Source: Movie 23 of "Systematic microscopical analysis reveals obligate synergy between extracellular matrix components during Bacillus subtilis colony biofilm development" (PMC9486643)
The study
The authors film colony biofilms of B. subtilis NCIB 3610 and of mutants lacking extracellular matrix genes, growing on MSgg agar at 30 °C, to ask how matrix components affect growth and movement of the biomass.

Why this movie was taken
It is one of a set, one strain per movie, viewing the biofilm-agar interface from below, close to the colony edge. This strain lacks epsH, needed to make the matrix exopolysaccharide. About 20% of the founding cells carry constitutive GFP (white); the other 80% are the same mutant without GFP and appear dark. Single panel, confocal, 10x objective. The printed clock, apparently biofilm age, runs from 12 h 0 min to 26 h 42 min. Scale bar 100 µm. The side facing the colony edge is not labelled; in the paper's edge-expansion movies, outward is left to right.

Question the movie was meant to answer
How, if at all, does the biomass at the agar surface move and change over time in this strain?

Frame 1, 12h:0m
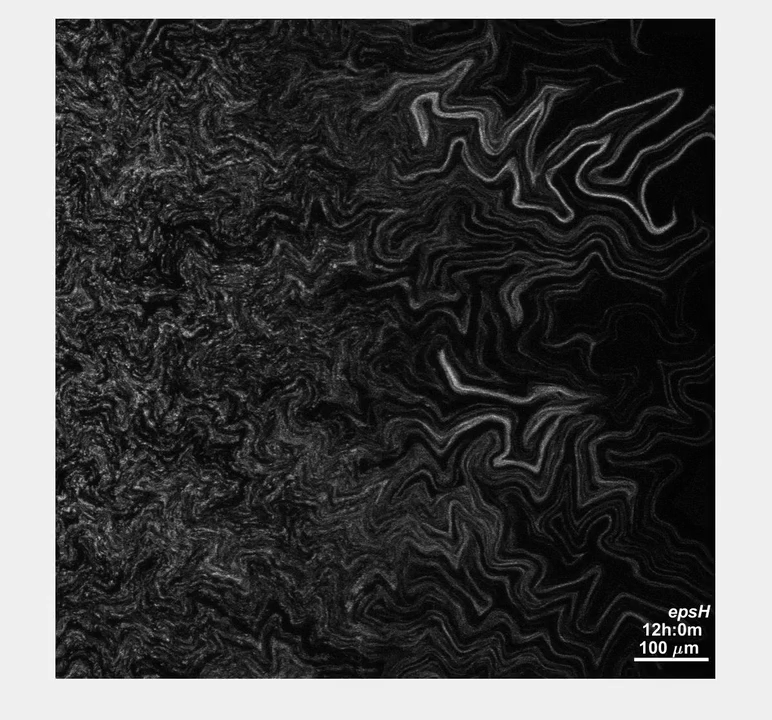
A Bacillus subtilis colony is growing on agar by elongation and division, and at 12 h the cells at its base form a folded mat of aligned cells, probably chains whose daughters stay joined after division. In the wild type, chaining and matrix production are linked by the SinR/SlrR regulatory circuit. The matrix combines the epsA-O exopolysaccharide, TasA fibres and a BslA surface coat; in other studies, the exopolysaccharide helps the colony swell osmotically and spread. This epsH mutant lacks that polymer but can in principle still make the protein components. The test is whether growth alone moves, folds or rearranges biomass against the agar.

GFP is inherited, so each bright strand probably marks descendants of one or a few labelled founders, and the dark lanes hold unlabelled siblings rather than empty space. Toward the presumed colony edge, lineages form long, continuous strands bent into hairpins and zigzags, as expected if chains elongate under confinement and buckle. Further inward, labelled and unlabelled cells are interleaved in short, tightly crumpled, speckled segments, probably because many founders seeded that region densely, whereas few lineages populated the expanding rim. A single frame cannot show whether this mat is still moving, and the colony's boundary is not identifiable here.

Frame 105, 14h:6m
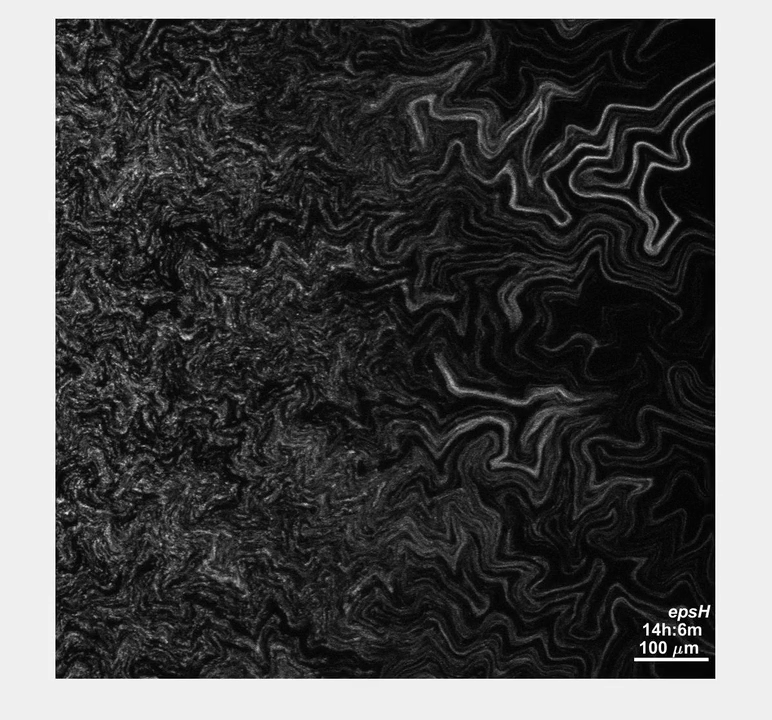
Biomass nearest the presumed colony edge is still growing and being pushed outward, while the mat behind it hardly moves. The tip of the long labelled hairpin advances nearly 50 µm along its own axis in the first 54 minutes and then leaves view, which supports the assumed outward direction. Its flanking strands meanwhile go from gentle curves to sharp zigzags, and new loops crowd in farther along the rim. Strands that lengthen faster than they can advance should buckle this way, and chains of B. subtilis are known to buckle locally under friction with agar (PMC6533293). Unlabelled siblings growing alongside could also be bending them.

The push goes both ways: strands 100-200 µm behind the rim shift inward by about 1-2 µm as the rim moves out, as expected if the growing zone presses against the mat behind it. The strands stay continuous as they fold, which fits joined or tightly aligned cells rather than individually swimming ones. Further inward, the crumpled segments keep their positions, probably because growth there has slowed, the cells are jammed, or both. So without exopolysaccharide, the rim still expands and folds against the agar over these two hours.

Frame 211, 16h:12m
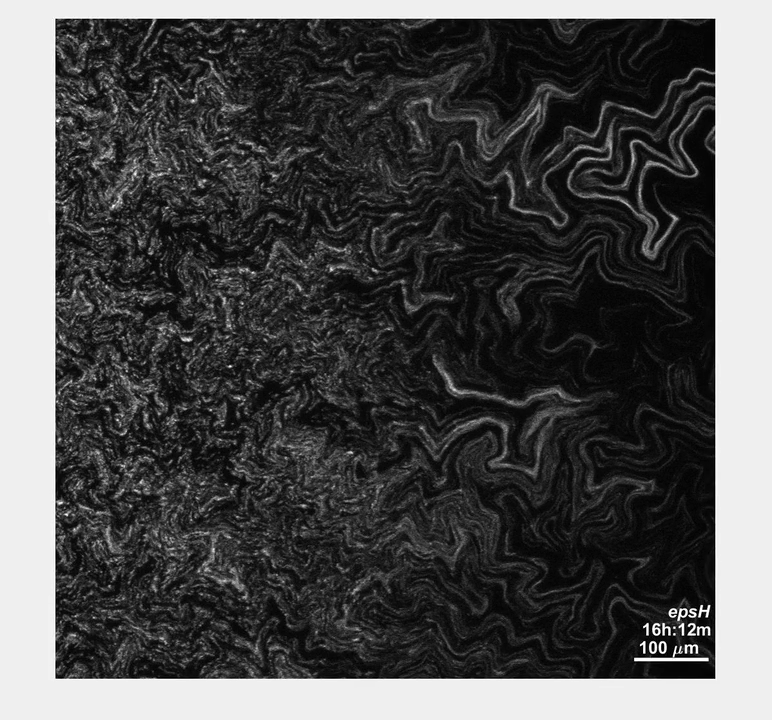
The zone where the biomass still makes large folds is narrowing toward the presumed colony edge, and its outward advance ends. In the outermost 100 µm or so in view, the paired labelled strands, nearly straight at 14 h, take on faint kinks from about 15 h, which become clear steps by 16 h and are still sharpening. A further loop pushes in from the edge side from about 14 h 40 min. From about 15 h most outer lineages no longer move outward but creep inward, at up to roughly 1 µm per hour relative to the inner mat. Growth farther out, beyond view, is probably pushing back on this strip; shrinkage of the agar or colony could also draw it inward. Either way these lineages fold under compression rather than being carried outward as a sheet.

Just behind them, the large hairpin and older zigzags shift only by a micrometre or two, and the inner crumpled mat holds its pattern. Its GFP signal rises slightly, so many cells there remain intact, although this does not show that they divide. Nutrient or oxygen shortage may be slowing growth at the base, while upper layers out of this view may continue.

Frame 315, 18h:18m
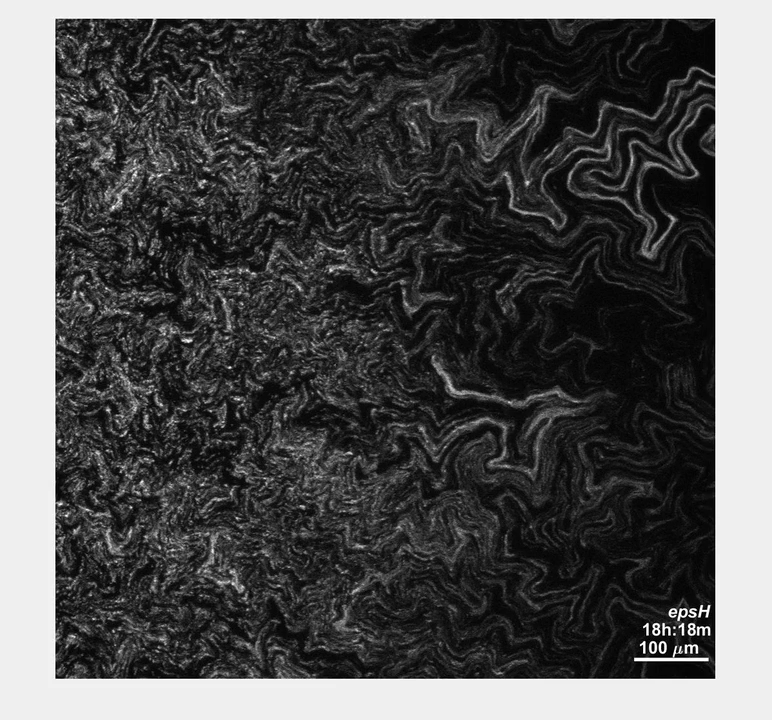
Large-scale motion in the basal mat has now nearly ceased, but the outer lineages are still being slowly compressed. The zigzags and hairpins nearest the presumed colony edge keep their overall arrangement, yet the small steps in the outermost strands go on sharpening until about 17 h 30 min, and the loop that entered from the edge side pushes farther in. The outer strip as a whole creeps inward by about 2 µm relative to the inner mat. Growth beyond the field probably supplies this push, though shrinkage of agar or biomass is an alternative.

Behind the rim, cell alignment loosens at fine scale: strands that were smooth become slightly wavy between bends that stay put, most clearly in the intermediate zone. Trapped chains that still lengthen a little would do this, and so would slow squeezing. Elongation in this plane has therefore probably become slow, rather than stopped. GFP signal rises by about 5-13% across the mat, so the cells are not lysing widely; they may be accumulating GFP, or more of them may be entering the focal plane. Local starvation, low oxygen or crowding could each explain the slowdown.

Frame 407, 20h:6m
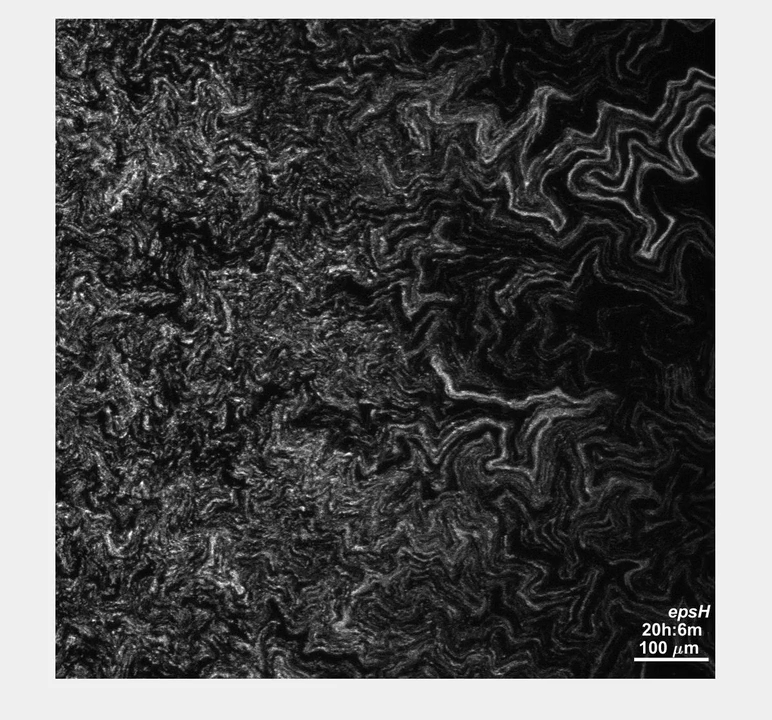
The basal mat keeps its large folds for another 1 h 48 min while its strands crinkle within them. The labelled zigzags and hairpins toward the presumed colony edge keep the same main bends, with no new large fold. They still creep inward, by roughly 1 µm, so slow compression continues and the arrest is not complete.

The main change is fine-scale and reaches outer as well as intermediate lineages. Strand edges that were smooth at 18 h turn wavy, single strands resolve into several thin parallel lines, and dark gaps between neighbours become more distinct. Slight elongation of trapped chains, compression from outside, or chains separating into shorter pieces could produce this; single cells are not resolved well enough to decide. Blurring by focus drift would smooth such detail rather than add it, although a shift into better focus could sharpen some of it.

GFP signal climbs a further 4-12%, most in the intermediate zone, which argues against widespread lysis at the base. Cells that still make GFP while dividing little would brighten this way, as would a denser layer against the agar. Even without exopolysaccharide, the mat is neither sliding as a sheet nor visibly being dragged by growth above it.

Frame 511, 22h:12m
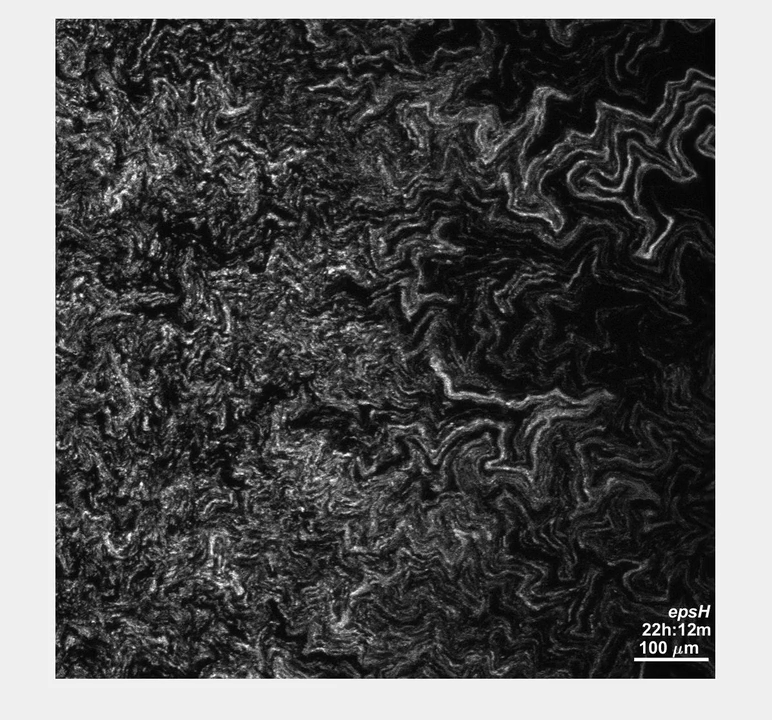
The large folds of the basal mat stay in place, but small openings now begin to appear in its inner part. A few rounded dark spots, roughly 11-16 µm across, emerge among densely labelled lineages and are recognisable by about 22 h. The label there fades while neighbouring strands brighten and shift little. Local cell death, a small patch lifting off the agar, a fluid pocket, or unlabelled cells pushing in could each do this; such gaps would go unseen inside unlabelled lineages.

The zigzags toward the presumed colony edge keep their main bends and creep inward by only about 1 µm. Their strands grow more finely crinkled, as the intermediate mat already did, so slight elongation or compression of trapped chains probably continues. GFP signal rises another 5-13%, which speaks against general GFP loss or death as the cause of the grainier texture.

Labelled and unlabelled lineages keep distinct borders. Swimming cells, if present, are therefore not mixing the mat appreciably at this scale, and the folding history remains preserved without exopolysaccharide. Starvation or oxygen limitation would fit cells that elongate little, and sporulation is possible at this age, but spores cannot be identified here.

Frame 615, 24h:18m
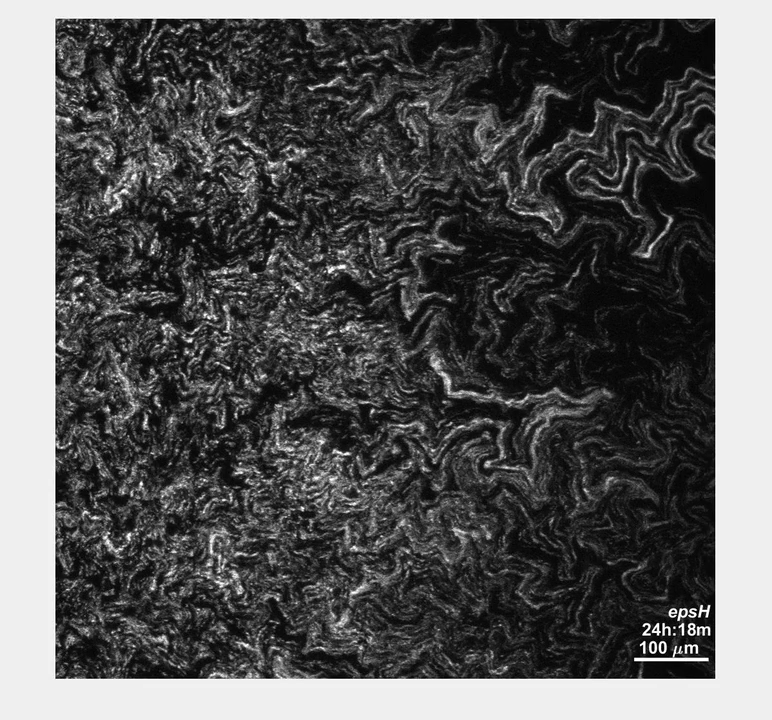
The inner basal mat keeps opening at scattered points while its large folds hold. The rounded dark gaps already faintly present at 22 h darken and widen, to roughly 14-20 µm by 24 h 18 min, while the lineages between them brighten and barely move. Loss of labelled cells from the plane is therefore local: cells may be dying there, lifting off the agar, or giving way to fluid or unlabelled neighbours. A uniform focus drift would not darken discrete spots while brightening their surroundings.

The outer zigzags, the large hairpin and the borders between labelled and unlabelled lineages keep their arrangement, apart from an inward creep of about 1 µm. Within these outlines, strands continue to crumple: intermediate patches resolve into short wavy segments, and the outer hairpins become more crinkled and less evenly aligned. Slight residual elongation of trapped chains could produce this, as could compaction from outside. Growth in this layer is now too slow to carry lineages past their neighbours.

GFP signal rises by another 5-11% across the mat, so there is no sign of widespread lysis.

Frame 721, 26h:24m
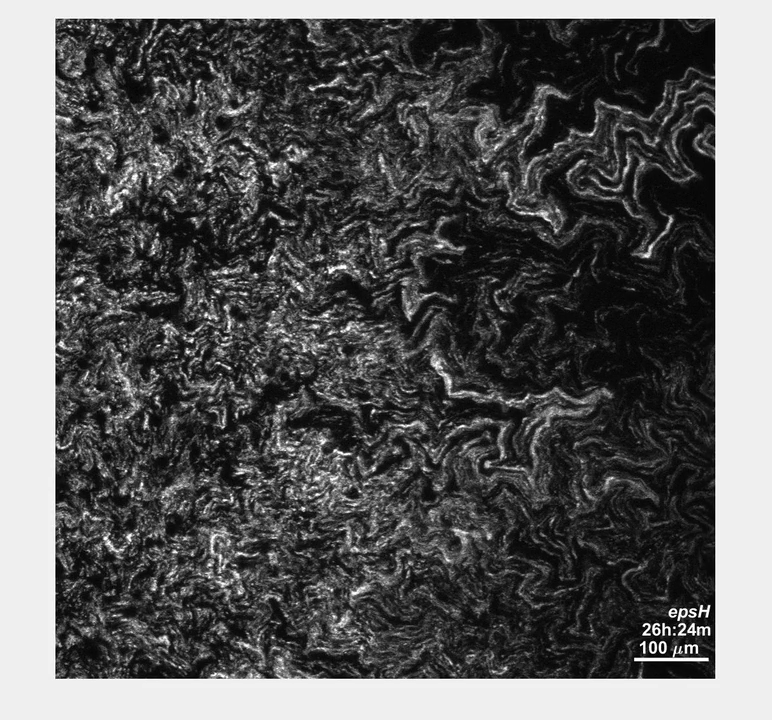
The rounded gaps in the inner mat deepen and widen, and the mat around them stays put. Several now measure close to 20 µm across, and their centres have lost most of the label signal while the surrounding lineages brighten further. Gaps that grow in place over hours suggest a slow local process. Cells there may have died and lost GFP, or small patches may have lifted off the agar and out of the focal plane; fluid pockets, or unlabelled cells pushing in, could look the same. Only the densely labelled inner region can reveal such gaps, so their absence near the rim is not informative.

Toward the presumed colony edge, the zigzags and hairpins keep their main bends and creep inward by about 1 µm at most, so the gaps have not released the folded mat. Fine crinkling of the strands also continues, but more slowly than before. Without exopolysaccharide, this layer therefore went through early growth-driven advance and buckling, then many hours of near-arrest with slow compression and fine crumpling. GFP signal still rises by 5-9%, which argues against widespread lysis, though not against local cell loss.

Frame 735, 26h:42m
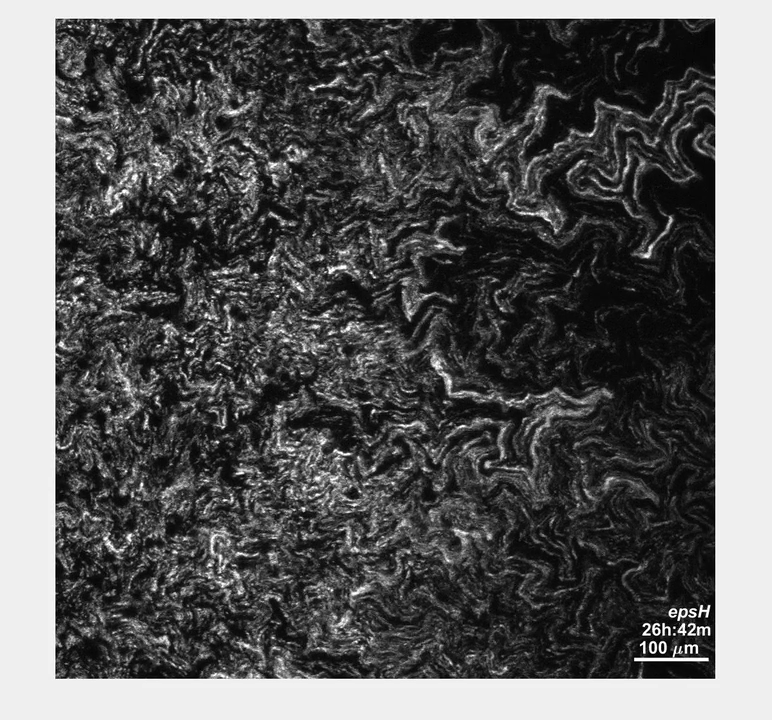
The basal mat did not visibly change in these last 18 minutes: its zigzags, hairpins and lineage borders stay in register. The rounded gaps among the inner lineages also keep their places, without clearly growing further or merging. If cells are dying or lifting off the agar there, the process is slow and local and does not loosen the surrounding folds.

Over the whole movie, the epsH mutant's base advanced outward near the presumed edge until about 15 h and went on making large folds until about 17 h 30 min. For the remaining nine or so hours the large folds stayed, but the layer was not inert: outer lineages crept inward, strands crinkled, GFP signal rose and gaps opened. Early motion therefore does not require the exopolysaccharide, and probably came from chain elongation under confinement. Local starvation, low oxygen or jamming could explain the slowdown. Whether the missing polymer contributes to it, for example through lost osmotic swelling, cannot be judged without the matching wild-type movie.

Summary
Without exopolysaccharide, the colony's base behaves as a confined mat of aligned cells, probably joined in chains, that buckles as it grows and then slows almost to a stop. Inherited GFP marks lineages: densely mixed further inward, and long separate strands toward the presumed edge. From 12 h, outer lineages advance outward; one hairpin tip moves nearly 50 µm in 54 minutes. Strands behind it lengthen against friction and neighbours and sharpen into zigzags, while inner cells hardly move. Outward advance in view ends at about 15 h, and the last large folds sharpen until about 17 h 30 min.

After that the large hairpins and zigzags keep their arrangement, but the layer is not inert. Outer lineages creep inward by roughly 6-8 µm relative to the inner mat between 16 h and the end. Strands crinkle progressively within the fixed folds, GFP signal rises to about 1.6-2 times its 12 h level, and rounded gaps open inward from about 20-22 h. Slow growth under local starvation or low oxygen, with crowding, probably explains the near-arrest; the movie cannot separate them.

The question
The basal biomass moves outward and buckles early, mainly toward the presumed edge. It then becomes nearly stationary at large scale, with slow inward creep and continuing fine crumpling. The movie answers the descriptive question clearly for this field: 12 h to 14 h 6 min shows advance, 14 h 6 min to 17 h 24 min the last folding, and 18 h 18 min to 26 h 42 min preserved folds with added crinkling and gaps. It answers the role of epsH only partly. Exopolysaccharide is not required for early motion. In what appear to be matching movies, the tapA mutant's base also nearly stops, apart from some late drift inward in the colony, whereas the bslA mutant's base keeps moving by several µm per hour. Near-arrest is therefore probably not unique to loss of exopolysaccharide; the wild type is still needed. Upper layers and the advancing edge are not visible.

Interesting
1. Fine crinkling and inward creep continue within near-arrested folds. Trapped chains may still elongate slightly, growth farther out may push back, or agar and biomass may shrink. Sure of the pattern, since blur would smooth the strands and stage drift would move the whole field; unsure of the cause. Test with a growth reporter, strain maps and beads in the agar.

2. Rounded gaps appear inward by about 22 h at roughly 11-16 µm and widen to about 20 µm. They could be local death, lifting from the agar, fluid pockets or unlabelled cells. Similar gaps appear in the tapA and bslA movies, so they do not seem specific to epsH. Sure they appear, unsure of the cause. Test with a dead-cell dye, a second fluorescent label on the other 80%, and z-stacks.

3. GFP signal climbs steadily, most in the intermediate mat and at the rim. Cells may accumulate GFP while dividing little, or the layer against the agar may become denser. The rise is clear in the frames, but its cause is not. Test with a second constitutive reporter and z-stacks.

